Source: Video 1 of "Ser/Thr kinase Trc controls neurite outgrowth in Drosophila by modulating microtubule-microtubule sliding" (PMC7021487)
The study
The authors use Drosophila S2 cells, cultured larval neurons and larvae to test whether the Ser/Thr kinase Trc and the kinesin-6 motor Pav, both known from cell division, affect the transport of microtubules along each other (microtubule sliding) in non-dividing cells.

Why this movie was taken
It is part of the first test of Trc in S2 cells. The cells express tubulin tagged with the photoconvertible protein tdEos. A 5 s pulse of 405 nm light limited to a small circle converts the tubulin in one region, and that marked population, shown in white, is followed by spinning disk confocal imaging. Cells were plated with cytochalasin D and a low dose of taxol. Three panels, left to right: control (Ctrl), Pav RNAi, Trc RNAi (dsRNA knockdown). One frame per minute; the printed clock runs from 0 to 16 min. Scale bar 10 µm.

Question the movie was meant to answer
How do the marked microtubules behave over time, and does this differ between control cells and cells depleted of Pav or Trc?

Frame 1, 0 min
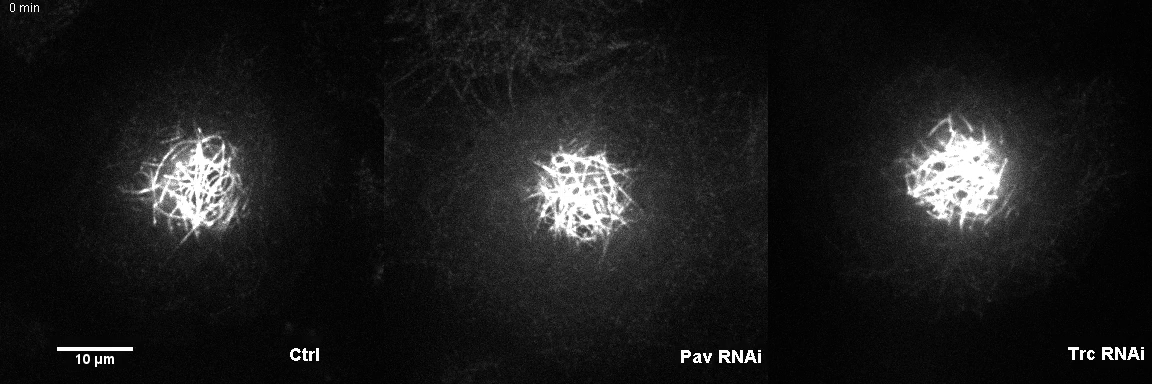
Each interphase S2 cell holds a dense, crossing microtubule network built from tubulin dimers, including tdEos-tubulin. In other work on these cells, kinesin-1 slides one microtubule along another, pushing filaments into new places and helping to form cell processes, and Pavarotti restrains this, probably by crosslinking microtubules. The knockdowns ask whether losing Pav or the kinase Trc releases that brake. Cytochalasin D disrupts actin filaments, limiting actin-driven flow, while low taxol damps polymer growth and shrinkage, so that marked segments leaving the patch would more likely have been transported than newly assembled.

At 0 min, all three cells carry the converted tubulin as a compact patch roughly 12 µm across. Most label is already in polymer, because the patch resolves into crossing filaments and bundles with dark gaps between them; the surrounding haze probably combines free converted dimers and out-of-focus light. Short segments project past the patch edge in every cell, where microtubules cross the conversion boundary or have already moved slightly. Several control microtubules are curved, suggesting bending forces, whereas the Pav-depleted network looks straighter. One frame cannot show movement, so these comparable patches serve as the baseline: sliding should carry marked segments into the weakly labelled cytoplasm.

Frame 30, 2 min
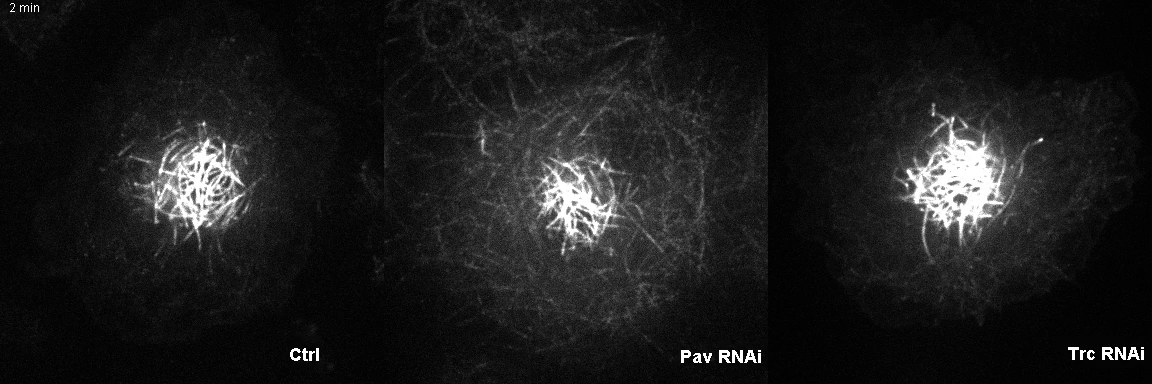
Microtubules are already being moved out of the marked region, most clearly in the Pav-depleted cell. By 1 min long marked filaments project from its patch, and a bright segment lies unconnected about 8 µm beyond the edge; by 2 min that segment is gone and another lies detached on the opposite flank. Detached, strongly labelled polymer points to transport of whole microtubules, probably kinesin-1 sliding, since new assembly would draw on diluted tubulin. The patch also thins on one side and rearranges, and curved filaments now weaken my earlier impression of a straighter network.

The Trc-depleted cell responds more slowly: by 2 min, curved microtubules reach several micrometres from its patch, as if pushed while bending. Control microtubules shift too, but mostly as short segments near the boundary.

Dim filaments emerge across the Pav-depleted cell. The smooth haze close to the patch falls, but signal farther out rises by roughly 20-40%, so converted tubulin is spreading outward. Probably free dimers diffuse away and join distant polymer. A focus change is unlikely, because the neighbouring cell keeps the same brightness and sharpness. Two minutes in single cells is only suggestive.

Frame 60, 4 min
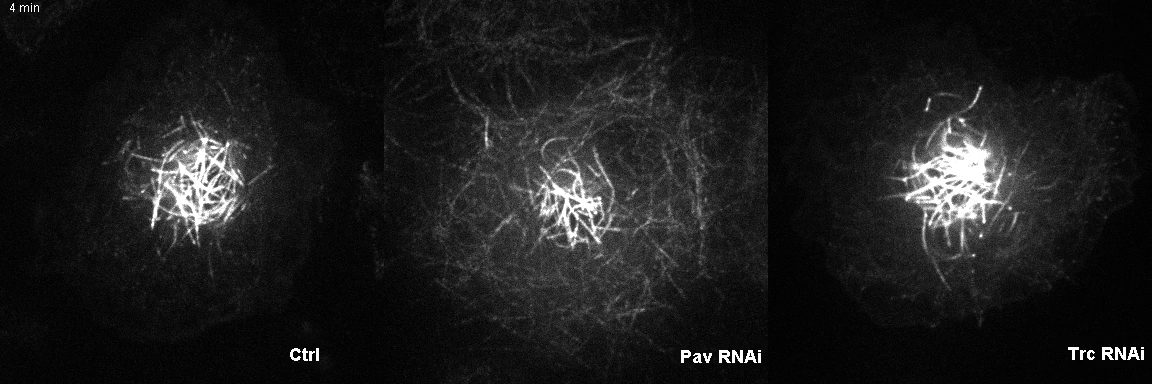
Both knockdown networks keep moving marked microtubules, while the control population rearranges mostly within its original region, with only short segments shifting near the edge and one faint filament lying beyond it.

The Pav-depleted cell loses the most filaments from its patch, which opens into a sparse tangle. Long microtubules bow along its flank, and one curls into a hook by 4 min, as expected if motors push one part of a filament while another part is held. One outlying filament's leading end advances about 3 µm from 2 to 3 min, then stops, and the detached segment on the opposite flank hardly moves. Transport is therefore intermittent, perhaps because motors engage and release or crosslinks catch the filament.

The Trc-depleted cell is catching up: two segments lie detached beyond its patch at 3 min and stay nearby at 4 min, while the curved filament on the opposite side reaches farther out. That extension alone could be growth, but the bright detached pieces favour sliding. Bleaching explains little of the thinning in the Pav-depleted patch, because the neighbouring cell stays equally bright while the surrounding cytoplasm brightens. Some filaments may still have left focus.

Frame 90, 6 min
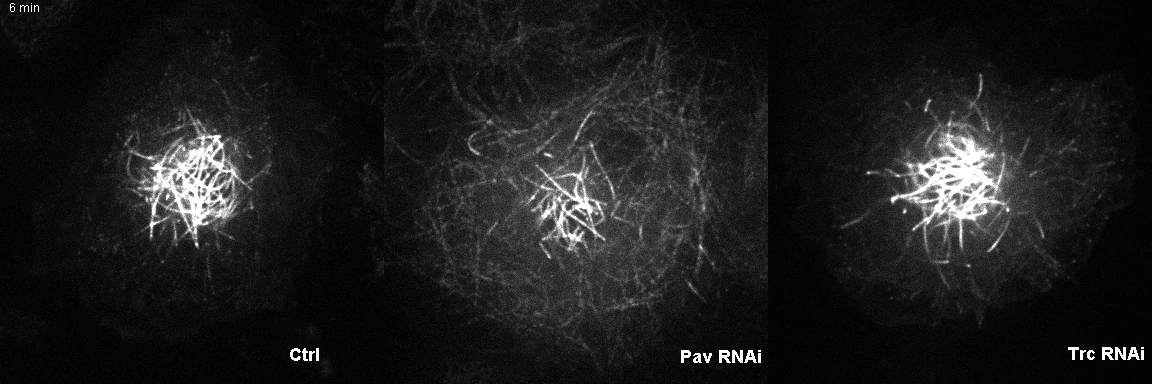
Both knockdown cells are now releasing whole microtubules from the marked population rather than only bending them at its edge. In the Pav-depleted cell, the hooked filament is gone within a minute and a bright, curved segment lies free just beyond that side of the patch, perhaps the same microtubule released. By 6 min a bright segment there, probably the same one, has turned and lies farther out. The outlying filament that had stalled moves again: its leading end gains about 3 µm by 5 min and another 1-2 µm by 6 min, and the bright stretch behind it follows, so this is more than growth at the tip. On the opposite flank, the segment that had hardly moved since 2 min curls into a hook, as expected if motors keep pushing while one end is blocked.

The Trc-depleted cell increasingly resembles it: a long filament extends from the patch at 5 min, and by 6 min its outer part appears as a separate segment, while new curved microtubules project on other sides. One short outlying piece hardly moves, so transport remains intermittent, and the long curved filament seen at 4 min has withdrawn, shifted or left focus.

Control microtubules still jostle and bend, but the dense patch largely holds its extent, consistent with an intact brake.

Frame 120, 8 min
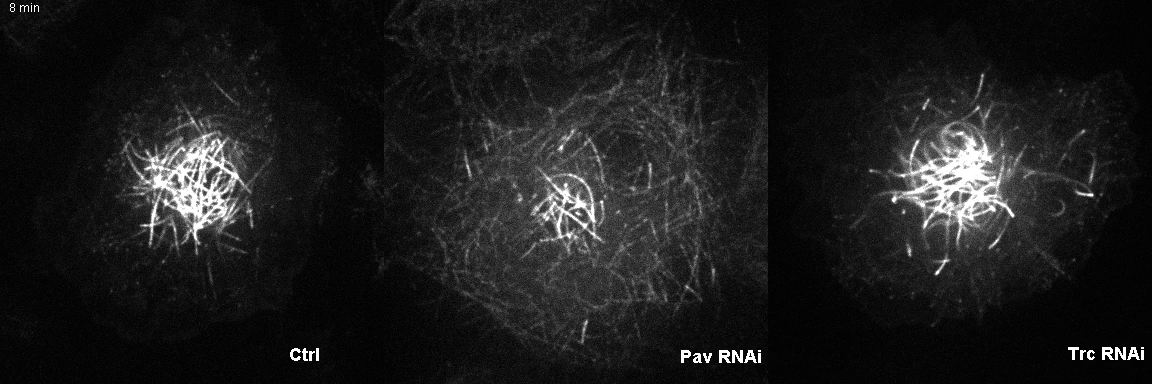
Microtubule transport is now carrying marked polymer deep into the cytoplasm of both knockdown cells. In the Trc-depleted cell, brightly marked segments reach the far flank by 8 min, about a patch-width from their source, and a long curved filament now stretches toward them. Their brightness favours relocated polymer over new assembly, although some could have entered focus from another depth. Other filaments coil above the patch, probably because motors push them against a blocked end, while two bright pieces that appeared on the opposite side by 7 min then barely move.

The Pav-depleted cell shows the same bursts. A bright segment appears far from the patch within one minute, then shifts about 1.5 µm outward. The outlying hook is gone by 7 min and a straighter segment lies nearby, perhaps the same microtubule after release. Within the thinning patch, one filament bows into a wide arc.

Control microtubules splay modestly on one side. The faint filament that had already lain beyond the patch for several minutes now shows more of its length and reaches slightly farther out, by sliding, growth or a change in depth. Sliding there looks restrained rather than absent.

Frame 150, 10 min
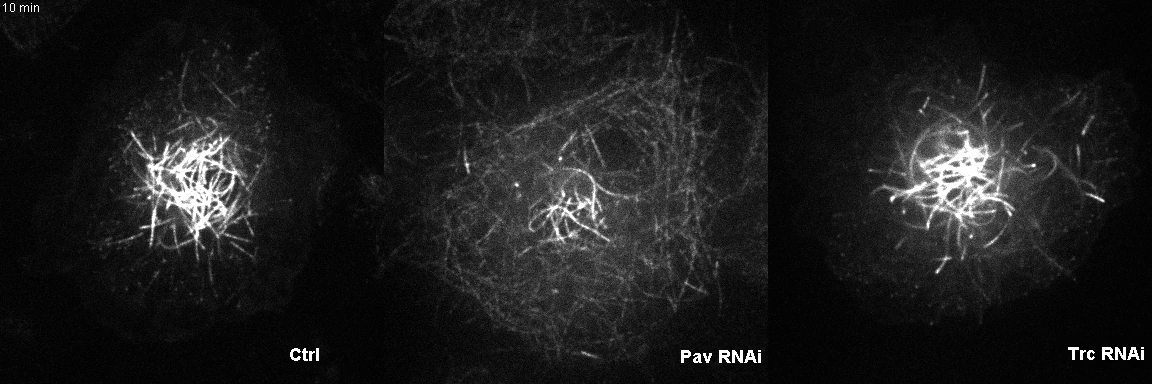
Microtubules in both knockdown cells keep moving in short bursts, and the Trc-depleted cell shows well how force builds when transport is blocked. The bright tip of its long filament at the far flank advances by 9 min and then stops, while the dimmer length behind it bows into an arc, as expected if motors push the shaft after its end has caught. Another marked tip leaves the patch on that side, moving roughly 2 µm in a minute. Because this far bright segment has a dim shaft, some pieces I called detached may be bright stretches of longer, weakly labelled microtubules.

In the Pav-depleted cell, the filament arched within the patch unbends and extends its end into the cytoplasm by 10 min. A distant segment pivots, then shifts about 3 µm toward the cell edge, while another stays put, probably held by the surrounding network.

The control cell now shows a burst of its own. Between 8 and 9 min a dim curved filament about 8 µm long appears, reaching outward from the patch edge, and by 10 min it lies nearly separate. This is as fast as events in the knockdown cells, although it could partly have entered focus. Most marked polymer in the control still only bends and reshuffles locally, so the brake makes such events rarer rather than impossible.

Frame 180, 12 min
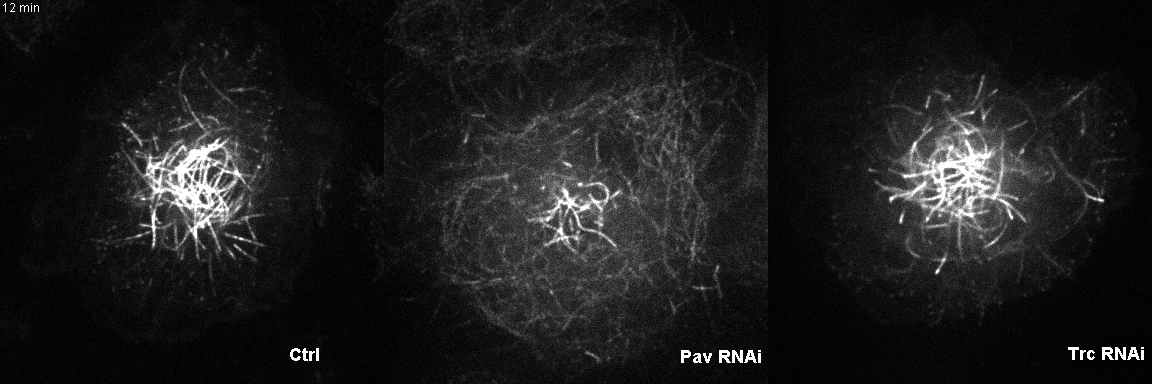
The Pav-depleted cell now folds microtubules back near the patch as well as exporting them. Where a long filament had reached into the cytoplasm at 10 min, a thicker, forked pair stands at 11 min with its end about 2-3 µm away from the earlier one, and by 12 min a tight hook occupies that site. This may be one microtubule pulled back and folded, although crowding and one-minute gaps leave its identity uncertain. Polymer growth cannot easily explain a fold; motors pulling along differently oriented neighbours could. A distant segment that had stayed put since 7 min starts to move, about 1 µm in the first minute and 2 µm in the second, while another near the cell edge barely moves. The weakly labelled bundle above the patch also loosens and becomes wavy, suggesting that the wider network is moving.

In the Trc-depleted cell, more curved filaments emerge around the patch. The stalled far tip stays put while the arc behind it changes shape, consistent with a caught end and a moving shaft.

Control filaments extend somewhat farther beyond one flank, but the dense marked population remains together.

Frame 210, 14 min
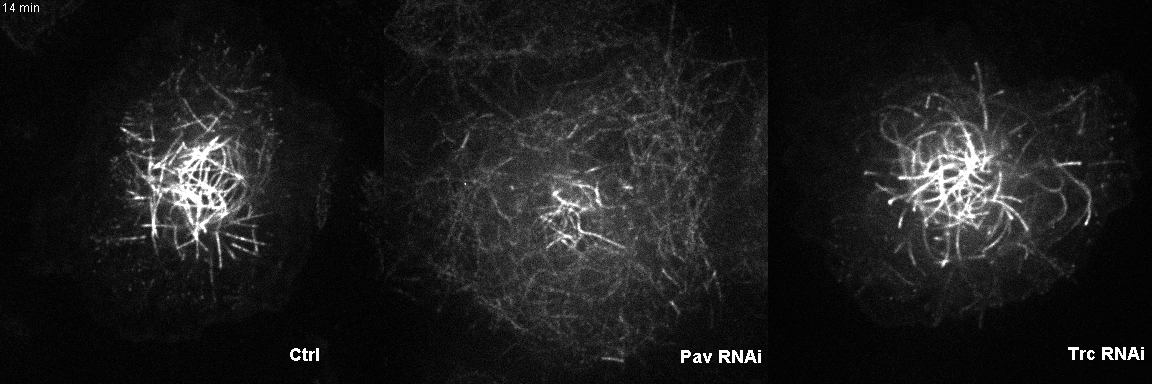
The caught end in the Trc-depleted cell now appears to have slipped free. The bright tip at the far flank, which had pointed outward, swings round within a minute so the filament follows the arc already formed behind it, probably relieving stored bending; it then holds that shape. Beside it, a small hook winds into a loop by 13 min and opens into broad curves by 14 min, while another bright tip advances about 3 µm in the second minute. Such rapid winding and unwinding fits motors pushing against temporary anchors better than polymer growth.

In the Pav-depleted cell, the tight hook opens into an angular, wavy filament. One segment near the cell edge moves only about 1 µm in the first minute, then about 3.5 µm along that edge in the next. The weakly labelled bundle above the patch has dispersed into scattered filaments, strengthening the case that the wider network is moving.

Control microtubules make small local adjustments; most projecting filaments keep their positions, consistent with sliding still being restrained.

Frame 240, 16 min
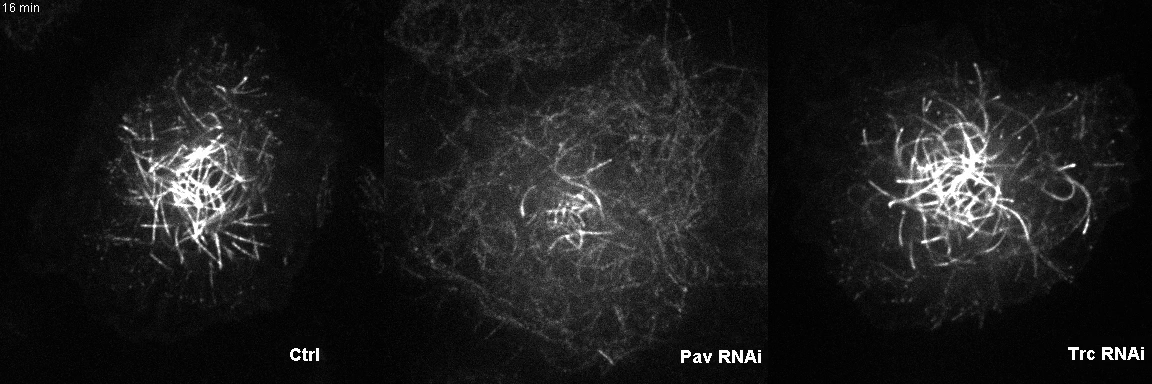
Microtubules in all three cells are still being moved at 16 min, so sliding has not run down. In the Pav-depleted cell, the angular filament is replaced within a minute by a smooth arc, probably the same one relaxing. By 16 min that arc joins a dimmer S-shaped length reaching away from the patch, though this could be a second filament. A lower filament bows, then straightens with its end drawn back about 2 µm, and a segment at the cell edge pivots. Few bright filaments remain together. The neighbouring cell has not dimmed, so bleaching is a poor explanation and most of the lost label has probably moved away.

In the Trc-depleted cell, a short filament winds into a tighter hook beside the released one, which holds its shape. Its core stays dense, so dispersal is less complete here.

The control cell also sends out marked polymer: by 15 min two bright segments lie about 8-9 µm beyond the patch edge where only dim filaments lay a minute earlier, and one pivots by 16 min. They look transported, although both could have entered focus. Most other control microtubules readjust in place. In these single cells, losing either protein appears to free sliding. That fits Trc working through Pavarotti, but cannot establish it.

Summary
S2 cells keep a dense interphase microtubule network in which motors, in other work mainly kinesin-1, can slide one filament along another (PMC4739764). Pavarotti restrains this, probably as a crosslinker; purified Pav bundles microtubules (PMC4838857). At 0 min the three cells hold comparable compact patches of marked polymer, 12-13 µm across. The Pav-depleted cell responds first, with long filaments and detached segments outside the patch by 1-2 min and a thinned, open tangle by 4 min. The Trc-depleted cell follows, with outlying pieces at 3-4 min and marked polymer about a patch-width away by 8 min. Transport in both is intermittent: filaments advance up to about 3 µm in a minute, stall, bow or hook, and sometimes resume or release, as when the far Trc tip swings round between 12 and 14 min. Such folding and turning fits motor forces better than polymer growth. Control microtubules are not static. A faint filament lies beyond the patch from about 3 min, a curved one about 8 µm long emerges between 8 and 9 min, and two bright segments appear about 8-9 µm beyond the edge at 15 min. Most of its marked polymer still stays together. Motion continues to the end in all three.

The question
Marked microtubules bend, shift and leave the patch in all three cells, but earlier, more often and farther after either knockdown. The movie answers partly. The 4 and 8 min frames show the difference best: at 8 min the outermost 5% of filament signal begins about 10 µm from the patch centre in the control, 17 µm after Trc depletion and 19 µm after Pav depletion. By 16 min the control has reached 13 µm and the contrast with Trc depletion narrows. Brightness within the original patch falls by at least half in the Pav cell, about a quarter in the Trc cell and nearly a fifth in the control; saturation hides part of each loss. Bleaching is not the main cause, because a neighbouring cell stays equally bright, though single filaments may leave focus. With one cell per condition and no kinesin-1 depletion, the movie supports a sliding brake requiring both proteins, but cannot show that Trc acts through Pav. Single cells also vary: a small control cell in another movie of this study spreads its marked microtubules widely within 4-8 min.

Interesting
1. From 10 to 16 min about a quarter to a third of traced control filaments outside the patch are clearly bent, against more than half in the Trc- and Pav-depleted cells. Knockdown may raise motor force or leave anchors that catch moving filaments. Confidence in a general effect is low, because the small control cell in another movie forms many loops, so cell size and confinement may matter. Measure curvature in many cells of matched size, with and without kinesin-1 RNAi.

2. Several outlying filaments in the Trc-depleted cell carry a bright tip on a dim shaft (from 2 min, clearest at 8-16 min). A converted segment may lead older, weakly labelled polymer, or converted dimers may have been added at the end; an in-focus tip could look similar. Confidence is low. Image unconverted tubulin and an end marker such as EB1 together, in z-stacks.

3. A dim network brightens across the Pav-depleted cell, mostly within 4 min, while its neighbour does not change. Background conversion could explain the neighbour's constant filaments but not this rise, so converted dimers probably spread and join distant polymer despite taxol, with slid microtubules adding to it. Confidence is moderate that label arrives, low on how. Image before conversion, and repeat at matched expression and higher taxol.

